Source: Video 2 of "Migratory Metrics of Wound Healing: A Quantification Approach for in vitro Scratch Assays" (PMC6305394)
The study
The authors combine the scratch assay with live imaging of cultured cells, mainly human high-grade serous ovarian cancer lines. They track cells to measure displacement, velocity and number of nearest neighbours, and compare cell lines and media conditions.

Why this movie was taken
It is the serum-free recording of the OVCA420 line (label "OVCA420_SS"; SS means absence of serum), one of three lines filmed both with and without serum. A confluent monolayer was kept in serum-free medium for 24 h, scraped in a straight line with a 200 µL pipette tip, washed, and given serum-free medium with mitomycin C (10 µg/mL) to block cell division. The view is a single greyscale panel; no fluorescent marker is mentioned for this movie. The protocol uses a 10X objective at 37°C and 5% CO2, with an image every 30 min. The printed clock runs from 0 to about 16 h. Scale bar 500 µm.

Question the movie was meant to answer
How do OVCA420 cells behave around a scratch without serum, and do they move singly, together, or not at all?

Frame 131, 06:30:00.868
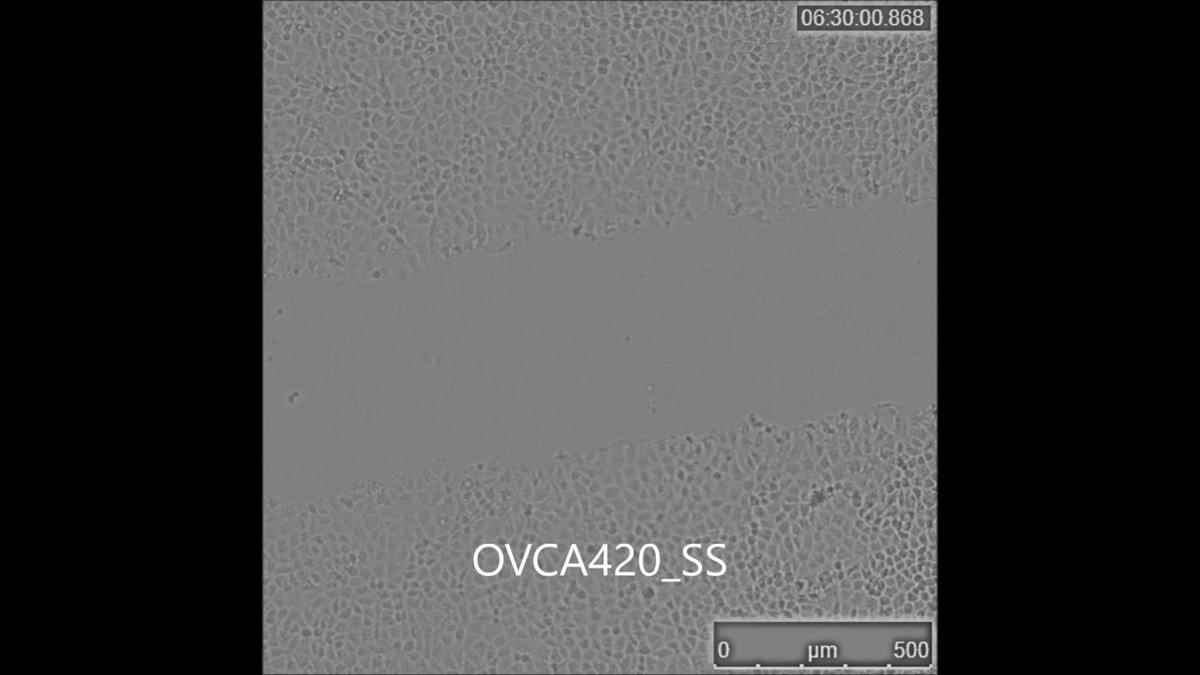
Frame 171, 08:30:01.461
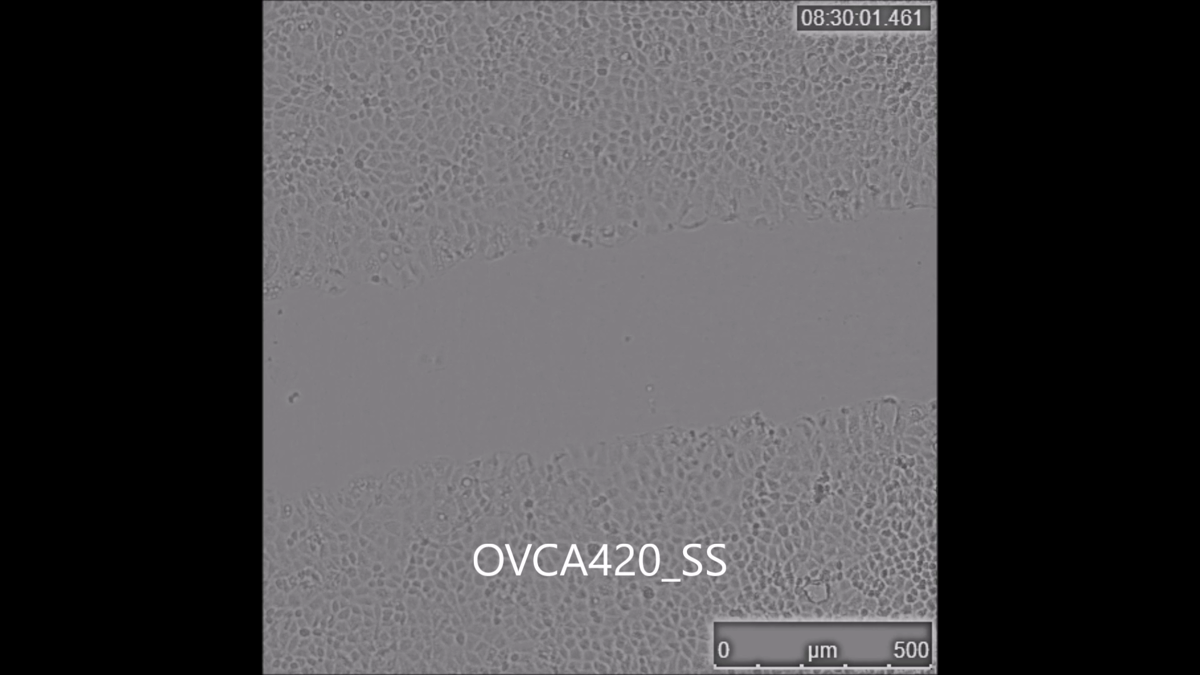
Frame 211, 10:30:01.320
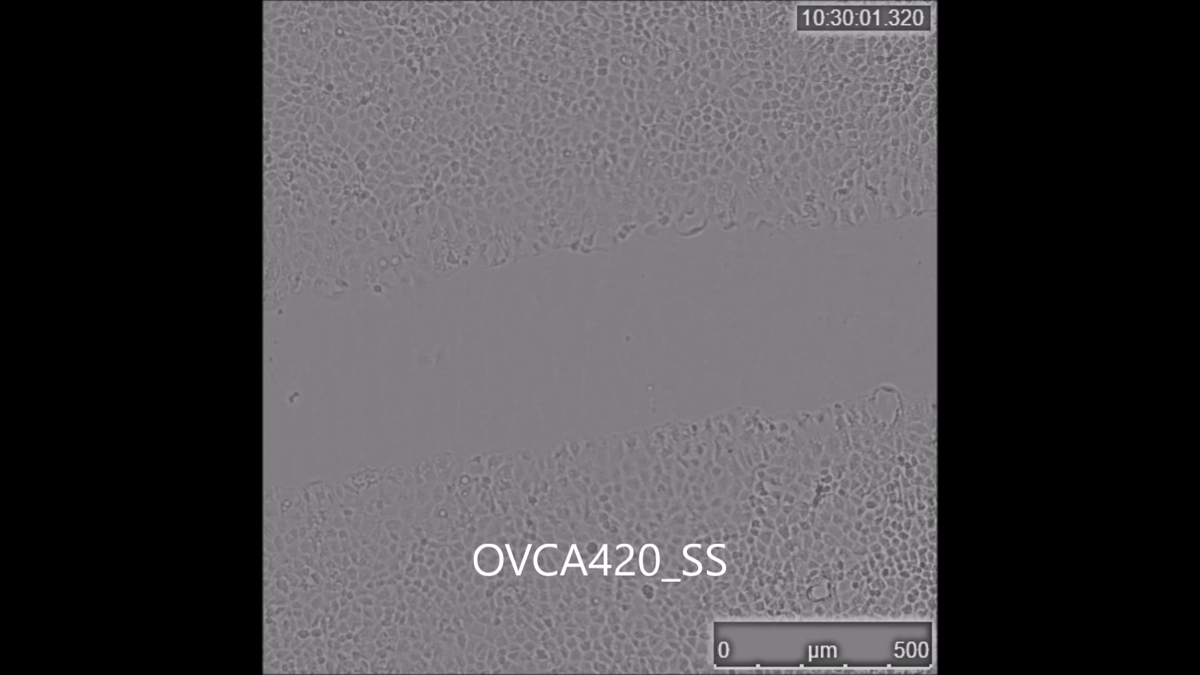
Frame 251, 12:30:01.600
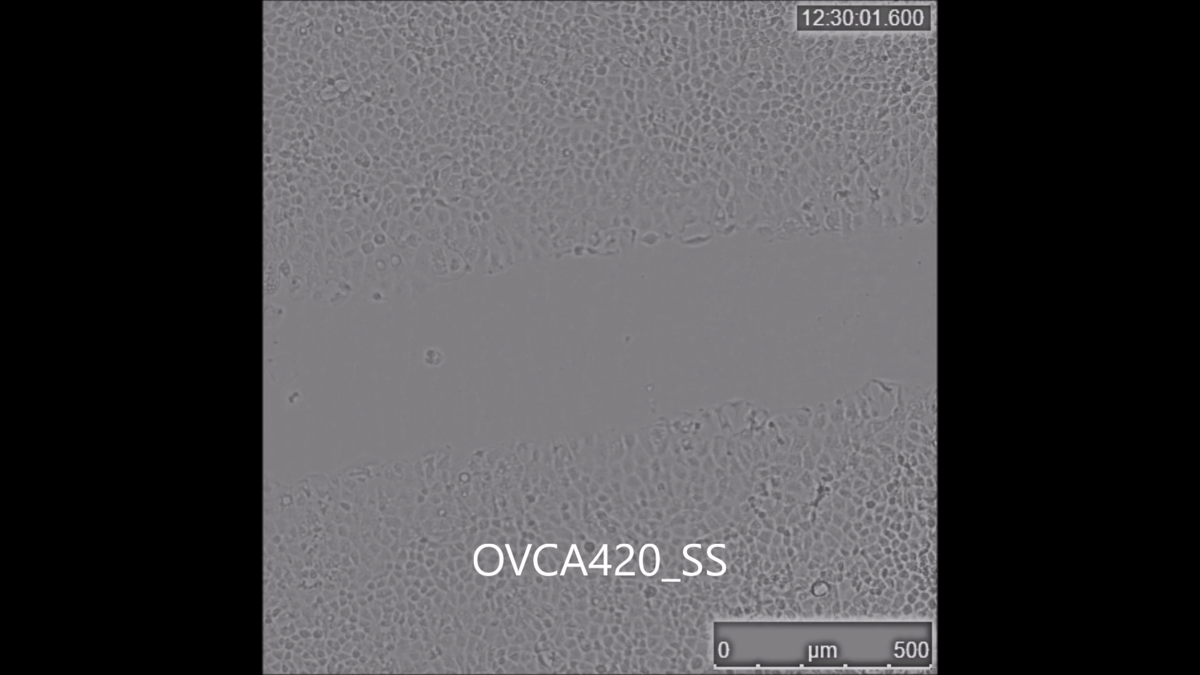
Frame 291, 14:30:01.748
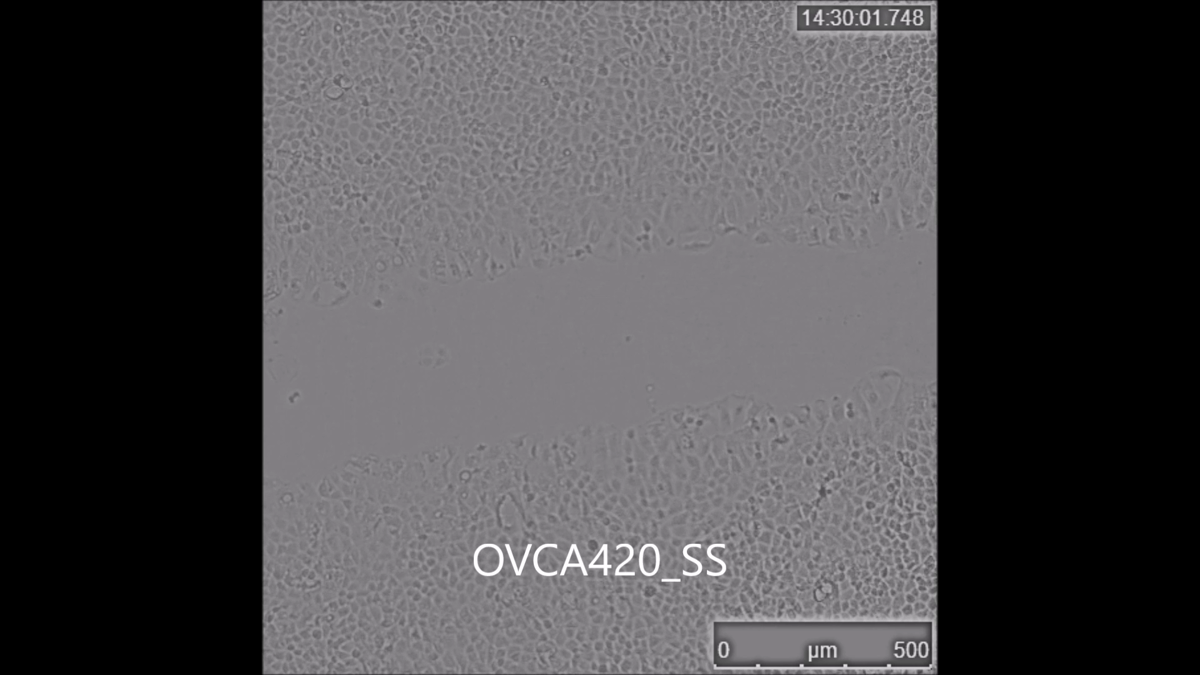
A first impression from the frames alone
A margin pocket opens under a thin arch, is crossed by cells, and becomes a forward-bulging front. Seen: a smooth patch behind the rim at 06:30 becomes a pocket by 07:30, about doubles in width by 10:30 under a dark arch that runs ahead of its neighbours, straightens by 12:30, is crossed by stretched cells by 13:30, and ends as a broad front protruding from the margin. Established: keratinocyte sheets can bridge non-adhesive substrate as suspended contractile strips. Inference: the edge here may advance by first throwing a bridge and then filling behind it, a stepwise mode distinct from steady lamellipodial crawling. One extremely flat leader cell is the main alternative.

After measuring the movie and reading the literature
Clear pocket behind one advancing wound edge
At one spot on the edge of a scratched ovarian cancer cell sheet, a smooth, dark-rimmed pocket grew to about 65 micrometres wide and the spot ended as a forward bulge, but the edge there showed no sudden forward step, and this unlabelled movie cannot show whether the pocket is a thin cell, a fluid space or a hole.

What cannot be settled comes first: the tests that would decide between a thin cell, a fluid space, a hole and a bridge need a membrane or nuclear label, or a z-section, and this greyscale movie has none. Texture stand-ins were inconclusive.

The pocket itself is real, as one event. The file holds 33 images at 30 min spacing. A smooth area at 6.5 h is sharply rimmed by 7.5 h and grows from about 37 to 64 um wide by 10.5 h, measured by eye. A rough automatic trace shows area rising from about 3,000 to 5,500 um2, though its widths are unreliable. A precursor exists from about 3.5 h. The spot ends 45-75 um ahead of its neighbours.

The proposed stepwise mode does not fit. Throwing a bridge and filling behind it should give a jump and a pause. The front advanced at 10.8 um/h in the first 6 h, 10.5 um/h while the pocket grew and 7.1 um/h later; the kymograph shows the rim riding the front from about 3 h. The bulge arises as this spot keeps going while its left side slows. The central strip is still smooth at 16 h, so filling by crossing cells is not shown; a nucleus-like body appears on the left from 14 h.

My best guess, about 50%, is one very thin or vacuole-bearing leader cell. A fan-shaped final form, a pale line ahead of the strand at 12.5 h and radial lines favour it, and a flat edge cell in the A4 movie looks partly similar. Against it, no nucleus is seen during the pocket phase, the interior grey level equals the gap, texture matches the gap at 13 h, and the front dips about 10 um between 13 and 14 h, which may be detection loss or a brief recoil. A hole (20%), a separate blister or balloon (16%) and a bridge (12%) stay open.

Counts limit the claim. Of 4 margin sites looked at over time, 1 became a clear bulge. None of 5 other movies showed the same structure, on a coarse look. Three smooth ring sites inside the intact sheet, 2 beside debris, show that a margin is not needed for clear dark-rimmed patches, but they may be a different thing.

Leader cells that make outgrowths are known (PMC6110746). Searched passages and Figures 1, 3 and 5 of the source paper do not describe the pocket. What remains new is one unexplained clear patch.

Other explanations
1) Suspended bridge over bare substrate, then filled (first reader), about 12%. Test needed: substrate contact. For: dark arch, grey level equal to gap, possible 10 um dip when the strand faded. Against: no forward step, central strip not filled by 16 h, no known non-adhesive patch. The stepwise part is contradicted at 30 min resolution; suspension itself is untested.
2) Real hole in the sheet behind the margin, about 20%. For: dark rim all round, grey level equal to gap, slowly advancing rear edge. Against: slightly raised core texture at most times and radial lines, both weak.
3) Fluid blister or dome, or debris-related balloon, not part of a leader cell, about 16%. For: 3 ring sites inside the intact sheet, 2 of 3 beginning beside bright or dark debris; 1 of 3 shrank over about 7 h, 1 lasted about 1.5 h, the twin persisted to the end. Against: the margin pocket has no such debris and moves with the front; the rings may be another phenomenon. Their interior texture varies (7x7 SD 1.7-11.4), so it links nothing.
4) Imaging artefact, about 2%: the structure moves with the edge through 20 images (6.5-16 h), sharply rimmed in about 12.

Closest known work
Nearest: PMC6110746 (opened by passages): MDCK leader cells with large lamellipodia move ahead at the wound margin and generate outgrowths. Same: a local lead with an outgrowth. Differs, and all that is left as new: a dark-rimmed clear area behind the leading edge, in one event.
PMC4309897 (opened by passages): HaCaT sheets close non-adhesive gaps as suspended sheets with actin cables; cites Vedula 2014 on keratinocyte bridges (not found, not opened). Differs: patterned non-adhesive substrate, labelled actin.
PMC11542918 (opened by passages): one giant vacuole filling most of an epithelial cell, reversible. Differs: needs detachment and actin disruption; adherent cells did not form it, which counts against the vacuole version.
PMC13469578 (opened by passages): model of spontaneous holes in monolayers; no holes at high friction. Differs: simulation, no wound edge.
PMC12527913 (search only): convex edges crawl, concave edges purse-string.

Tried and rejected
Bare-floor test by texture and grey level: inconclusive, part of it against a covered floor. Positive control for the texture test: the A4 flat cell gave 2.2-7.0 against A4 gap 1.9, so thin parts of a real cell can be nearly as smooth as gap and smoothness cannot tell cell from bare floor. Texture persistence: first run crashed, rerun inconclusive. Automatic rim trace: misses up to a third of rays. Stepwise advance: not seen by front tracking or kymograph. Global focus change: gap texture steady, but margin contrast falls at 12-13 h, so strand fading may be partly optical. The 30 min interval hides fast recoil. The other margin sites' fronts were judged by eye, not measured.

